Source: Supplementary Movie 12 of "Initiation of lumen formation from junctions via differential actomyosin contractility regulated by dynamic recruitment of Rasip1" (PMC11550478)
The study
The authors film living, anaesthetised zebrafish embryos while a new vessel along the back, the DLAV, forms where the tip cells of neighbouring sprouts meet. They ask how junctional proteins and the apical membrane become arranged at these contacts, and what the protein Rasip1 does there.

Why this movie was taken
It follows a non-muscle myosin II reporter together with a junction marker at endothelial cell-cell contacts in a rasip1 null mutant (rasip1 ubs28); a companion movie shows wild type. Green is Cdh5-Venus (VE-cadherin, adherens junctions); red is Myl9a-GFP (myosin light chain, expressed in the vessels). Colours are assigned by the authors. Three stacked panels, apparently of the same field: merge (top), green alone (middle), red alone (bottom). Confocal, 40x objective, filming from 30 hours post-fertilisation. The printed clock runs from 00:00 to 28:00, read as minutes:seconds; about 36 distinct frames suggest roughly 48 s between frames. No scale is given for the movie.

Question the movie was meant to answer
Without Rasip1, where are Cdh5 and myosin at the cell-cell contact, and how do their positions and shapes change over time?

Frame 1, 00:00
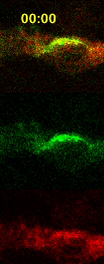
Two endothelial tip cells are joining to build the DLAV, and their contact must become both a firm seal and the starting point of a lumen. VE-cadherin (Cdh5) links the cells. Non-muscle myosin II, reported here by its light chain, pulls on actin behind those junctions. In normal anastomosis, known from other work, a small contact grows into a junctional ring, and junctional proteins clear from its centre as apical membrane is laid down there. Rasip1, a Rap1 effector, helps restrain RhoA-driven contractility in endothelium. This mutant therefore tests whether junctions and myosin still sort to the right places without it.

At the start, the cells already share an established contact: Cdh5 is concentrated in one continuous arc, thickest in its middle and thinning toward one end. No open ring with a cleared interior is evident, though a ring seen edge-on could also look like this. Myosin is enriched along the same arc, overlapping Cdh5, and is also spread through the cell bodies on either side. The contact thus probably carries actomyosin along it, but its tension cannot be read from one frame. The myosin-poor oval beneath the arc may be a nucleus or a fluid-filled space; neither marker distinguishes them.

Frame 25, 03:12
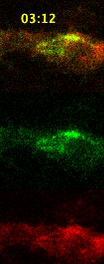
The contact is remodelling within minutes, so Cdh5 is being redistributed rather than held as a fixed seam. Between 00:48 and 01:36 one limb of the arc broadens into a diffuse Cdh5 patch. By 03:12 the patch has faint upper and lower strands that rejoin near the arc, perhaps a small, irregular loop. Cdh5 persists inside it, so clearance of junctional protein from the interior is not established. Meanwhile the strong Cdh5 segment shortens steadily, to about half its starting length, and gathers at the crest, where myosin concentrates with it.

Local actomyosin contraction could be gathering junctional Cdh5 at the crest while the limb loosens or spreads. In wild-type rings, brief local Myl9a enrichment accompanies junction constriction (PMC11564304), so this step need not be a mutant trait. Alternatively, the contact may be tilting, turning an edge-on junction partly face-on; a shift in focus could also contribute. The myosin-poor oval has become less distinct, so it gives no support for a stable, expanding lumen here.

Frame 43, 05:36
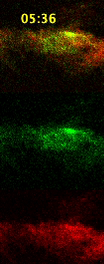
The contact now looks like a Cdh5-filled patch capped by a dense crest, with no sign of sorting into a rim and a cleared centre. The faint strands seen at 03:12 do not resolve into a stable loop. A bright Cdh5 cluster on the lower edge at 04:00 soon fades, and by 05:36 grainy Cdh5 fills the area between the crest and that edge, weakening the earlier suggestion of a small ring. This fits junctional protein failing to clear without Rasip1, but a young contact seen face-on could look similar, and Cdh5 in vesicles or out-of-focus membrane could contribute.

The crest tightens into a compact Cdh5 cluster by 04:48 and is still about as compact at 05:36. Myosin on it is strongest at 04:00–04:48, then eases slightly as it spreads along the neighbouring cortex. Contraction probably helped gather the cluster, which does not visibly relax when myosin starts to spread. A short myosin-rich projection beside the crest, clearest at 04:48, has largely gone by 05:36; it is probably transient protrusive activity.

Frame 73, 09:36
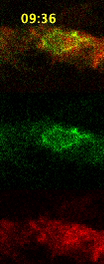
The endothelial contact is now sorting Cdh5 into a junctional ring, so my 05:36 reading that the patch might be failing to sort was premature. A rim emerges, clearest first along the lower edge near 08:00. By 09:36 it is an irregular, angular loop with a short junctional tail running along the vessel. Its rim is then about 20% brighter than the interior, against nearly equal at 05:36–07:12, so clearance has begun but is partial at best. Loss of Rasip1 therefore does not prevent ring assembly here, although a contact turning face-on would also reveal its rim.

The crest cluster shrinks to a small spot as Cdh5 becomes more even around the rim. Myosin keeps a focus there until 08:48 and at 08:00 also outlines the lower rim and tail, so junctional actomyosin can briefly assemble; in wild-type rings Myl9a lies mainly along the junction (PMC11564304). By 09:36 its strongest local patch lies within the ring's tail-side half, beside the rim rather than only on it. That fits poorly confined contractility without Rasip1, but cortical myosin above or below could overlap. The myosin-poor pocket beneath lies outside the ring; rasip1 mutants can form luminal pockets there (PMC8380458), but nothing here identifies one.

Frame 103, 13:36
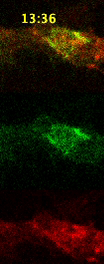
The contact is not holding the ring it formed. Cdh5 is being redistributed into a wedge, so my 09:36 reading of progressive sorting was too strong. The rim blurs by 10:24 as grainy Cdh5 again fills the interior, and from about 11:12 the lower edge is drawn out into an oblique side ending in a point. By 13:36 that side and the crest are the best-defined borders, while the interior still contains Cdh5. Interior clearance has therefore not advanced, although changing tilt or focus could also blur a rim.

At the crest, Cdh5 changes from a spot to a thick bar, mostly in the last step. Myosin overlaps the bar but also forms a strong patch just inside it and spreads across the contact, rather than tracing the rim. Uneven actomyosin pull from the cortex could be deforming the junction and bunching Cdh5 there. This fits poorly confined contractility without Rasip1, but myosin localisation alone does not measure tension. No distinct lumen has appeared within the contact.

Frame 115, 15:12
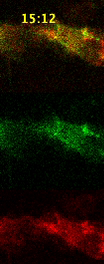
The contact is losing its remaining junctional borders, and its Cdh5 is becoming a diffuse patch with one strong focus rather than re-forming a ring. The oblique side is still partly sharp at 14:24 but grainy and poorly defined by 15:12, and its pointed end has gone. The crest bar shortens into a spot with a few weak Cdh5 beads trailing from it, mostly in the last step. The bar may be fragmenting or its Cdh5 dispersing, although a slight focus change could also soften these borders. Cdh5 still fills the interior, so there is still no sign of clearance or a lumen.

Myosin shifts its balance across the contact. The strong patch inside the crest weakens, leaving a smaller one by the Cdh5 spot, while myosin builds up at the opposite end, where the vessel narrows. That new patch only partly overlaps Cdh5, so contractile cortex is probably being reorganised near the junction without settling along it. This fits poorly confined contractility without Rasip1, but wild type is needed for comparison.

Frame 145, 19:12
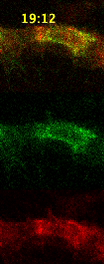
The contact is regaining a bounded outline, so the loss of borders at 15:12 was temporary rather than a steady breakdown. Its narrow end first extends a little along the vessel, and the borders sharpen mainly after 18:24. By 19:12 the Cdh5 patch is a curved band with a concave lower edge, forked at its broad end into a point and a lower corner. Cdh5 at the crest stays a compact spot until 17:36, then spreads obliquely toward that point, evening out the border. The rim is now a little over 20% brighter than the interior, at least matching the 09:36 ring. Sorting has therefore resumed, but the interior still holds Cdh5 and no lumen is evident.

Myosin strengthens at the narrow end, forming a short band across the contact by 19:12, while a broader domain fills the forked end. The narrow end lengthens slightly as this band builds, so the band is not simply shortening it. A separate cortical focus beyond the forked end fades after 16:48. Pull from opposite ends could be stretching the contact and sharpening its corners, though tilt or focus could contribute. Myosin still does not trace the rim, so junctional shape and contractile cortex remain only loosely matched in this mutant.

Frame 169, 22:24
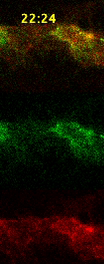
The contact is shortening from its narrow end while Cdh5 sorting is maintained and may advance. That end barely moves until 20:00, then draws toward the broad end, mostly between 20:48 and 22:24, turning the curved band into a compact, four-sided patch about a quarter shorter. By 22:24 the lower corner has become diffuse, yet the rim is overall about 30% brighter than the interior, slightly more than at 19:12. Clearance is thus still partial, and no lumen has opened.

The myosin band at the narrow end weakens by 20:00 and has largely gone by 20:48, before most of the withdrawal. Loss of anchorage or of adhesion there fits this order better than shortening driven by the band, although a brief contraction just before it disassembled remains possible. Myosin also brightens briefly at the lower corner before concentrating at a focus on the upper border by 22:24, overlapping Cdh5. Such shifting foci also occur on wild-type rings (PMC11564304), so they do not by themselves show an effect of losing Rasip1. Neighbouring tissue hardly moves along the vessel, so drift cannot explain the withdrawal, though tilt or focus could contribute.

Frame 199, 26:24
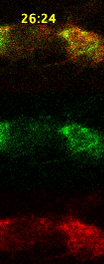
The contact is holding a partly cleared junctional loop, so the diffuse corner at 22:24 did not mean its border was breaking down. From 23:12 to 25:36 Cdh5 strands enclose a dimmer pocket beside the retracted end, and interior Cdh5 is at its lowest so far near 24:00–24:48. Cdh5 gathers into a compact cluster at that end, strongest at 24:48, and the adjoining edge becomes clearer. By 26:24 an oblique lower strand nearly closes an irregular loop, but interior Cdh5 is rising again and faint strands cross it. Rasip1 mutants are known to form reticulated junctions inside the apical compartment (PMC8380458), which this resembles. Clearance remains partial, and a change in tilt or focus could also alter the rim.

Myosin's focus on the upper border lasts until about 24:00, then gives way to a broad domain that strengthens inside the loop by 25:36. The Cdh5 cluster carries somewhat more myosin than most of the contact, though less enrichment than the early crest. Contractile cortex is thus probably spread across the contact face as well as present at this junction, which could hinder stable opening, though overlying cortex may contribute. Thin, weakly labelled processes appear below the contact at 24:00–24:48 and again at 26:24, probably short-lived filopodia.

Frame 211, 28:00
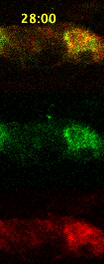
The contact is refilling with Cdh5, so the partial clearance seen up to 25:36 was not stable. Cdh5 outlines a nearly closed oval at 27:12, but its interior is already brighter than at 26:24, and by 28:00 grainy Cdh5 fills the centre almost to the level of the rim. Interior Cdh5 rises by nearly 30% over these steps, about twice as much as the rim, so the ring is masked by accumulation inside it more than by loss of its border. The cluster at the retracted end spreads into a short band, and the lower border bends inward over a pocket poor in both markers. This pocket lies outside the Cdh5 patch. Rasip1 mutants can form luminal pockets outside the ring (PMC8380458), but a withdrawn cell edge is equally possible.

Myosin rises across the contact face at the same time, by more than 20%, instead of resolving into a rim. Neighbouring signals do not brighten likewise, so this is not a general change in brightness, though compaction, tilt or focus could contribute. In other rasip1 mutant embryos Myl9a is ectopically enriched in the apical compartment, and the authors propose that it pulls junctional complexes inward (PMC11564304). The joint rise fits that idea, but no force is measured here.

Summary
Endothelial cells building the DLAV must seal their contact with VE-cadherin (Cdh5) while non-muscle myosin II pulls on the actin behind it. In normal anastomosis, known from other work, the junction becomes a ring and Cdh5 clears from its centre as apical membrane forms there. In this rasip1 mutant, the contact starts as one Cdh5 arc with overlapping myosin (00:00) and becomes a Cdh5-filled patch with a dense crest (05:36). A partly cleared ring appears by 08:00–09:36, with myosin briefly along its lower rim at 08:00, but gives way to a wedge (13:36), then a diffuse patch (15:12). A bounded outline returns by 19:12, and partial clearance lasts until about 25:36 while the narrow end draws in, mostly between 20:48 and 22:24. Cdh5 and myosin then rise together across the contact, and the centre has refilled by 28:00. Junction assembly thus continues, but no cleared state proves stable and no lumen is evident inside the contact. Myosin spread across the contact face is a probable cause, not a measured one.

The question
The movie answers this partly. Without Rasip1, Cdh5 still concentrates at borders, but also persists across the contact interior. Its shape changes from arc (00:00) to filled patch (05:36), irregular ring (09:36), wedge (13:36), bounded band (19:12), compact patch (22:24) and loop (26:24), before filling again (28:00). Even at its clearest (about 22:24–25:36) the rim is only some 20–30% brighter than the interior. Myosin overlaps Cdh5 along the first arc, then forms shifting foci at the crest, narrow end (15:12–19:12) and upper border (22:24), and finally spreads across the contact face (28:00). It outlines much of the rim only briefly (08:00). Shifting foci also occur on wild-type rings (PMC11564304); the broad domain over the contact is the more likely mutant feature, matching the apical Myl9a enrichment reported there for rasip1 mutants. In the authors' wild-type movies small patches open into loops, but in the myosin companion one of the two cells carries most of the Myl9a signal, which limits comparison. Tilt, focus and overlying cortex could mimic failed clearance, and one contact without an apical marker cannot establish Rasip1's role.

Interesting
1. Partial clearance occurs twice (08:00–09:36 and about 19:12–25:36) and is reversed each time. Without Rasip1, the defect may lie in keeping the centre clear rather than in building a ring. Confidence is low to moderate, because tilt could produce the same sequence. Fast volumetric imaging with an apical marker, in mutants and wild-type siblings, would test this.

2. A myosin band at the narrow end builds up by 19:12 and has largely gone by 20:48, before most of that end's withdrawal (20:48–22:24). The band may anchor the end rather than shorten it, so that its loss releases the junction. Confidence is low: this happened once, although tissue drift is too small to explain the movement. Laser ablation of such bands should trigger withdrawal if they anchor the end, and prevent it if they drive it.

3. Between 24:48 and 28:00, Cdh5 inside the contact rises by about half and myosin there by about 40%, while the contact shrinks only slightly. Contractile cortex may be drawing cadherin off the junction into the apical face. Confidence is low, since focus or compaction could raise both signals. Photoconverting rim Cdh5 would show whether it moves inward, and acute myosin inhibition should stop the refilling.

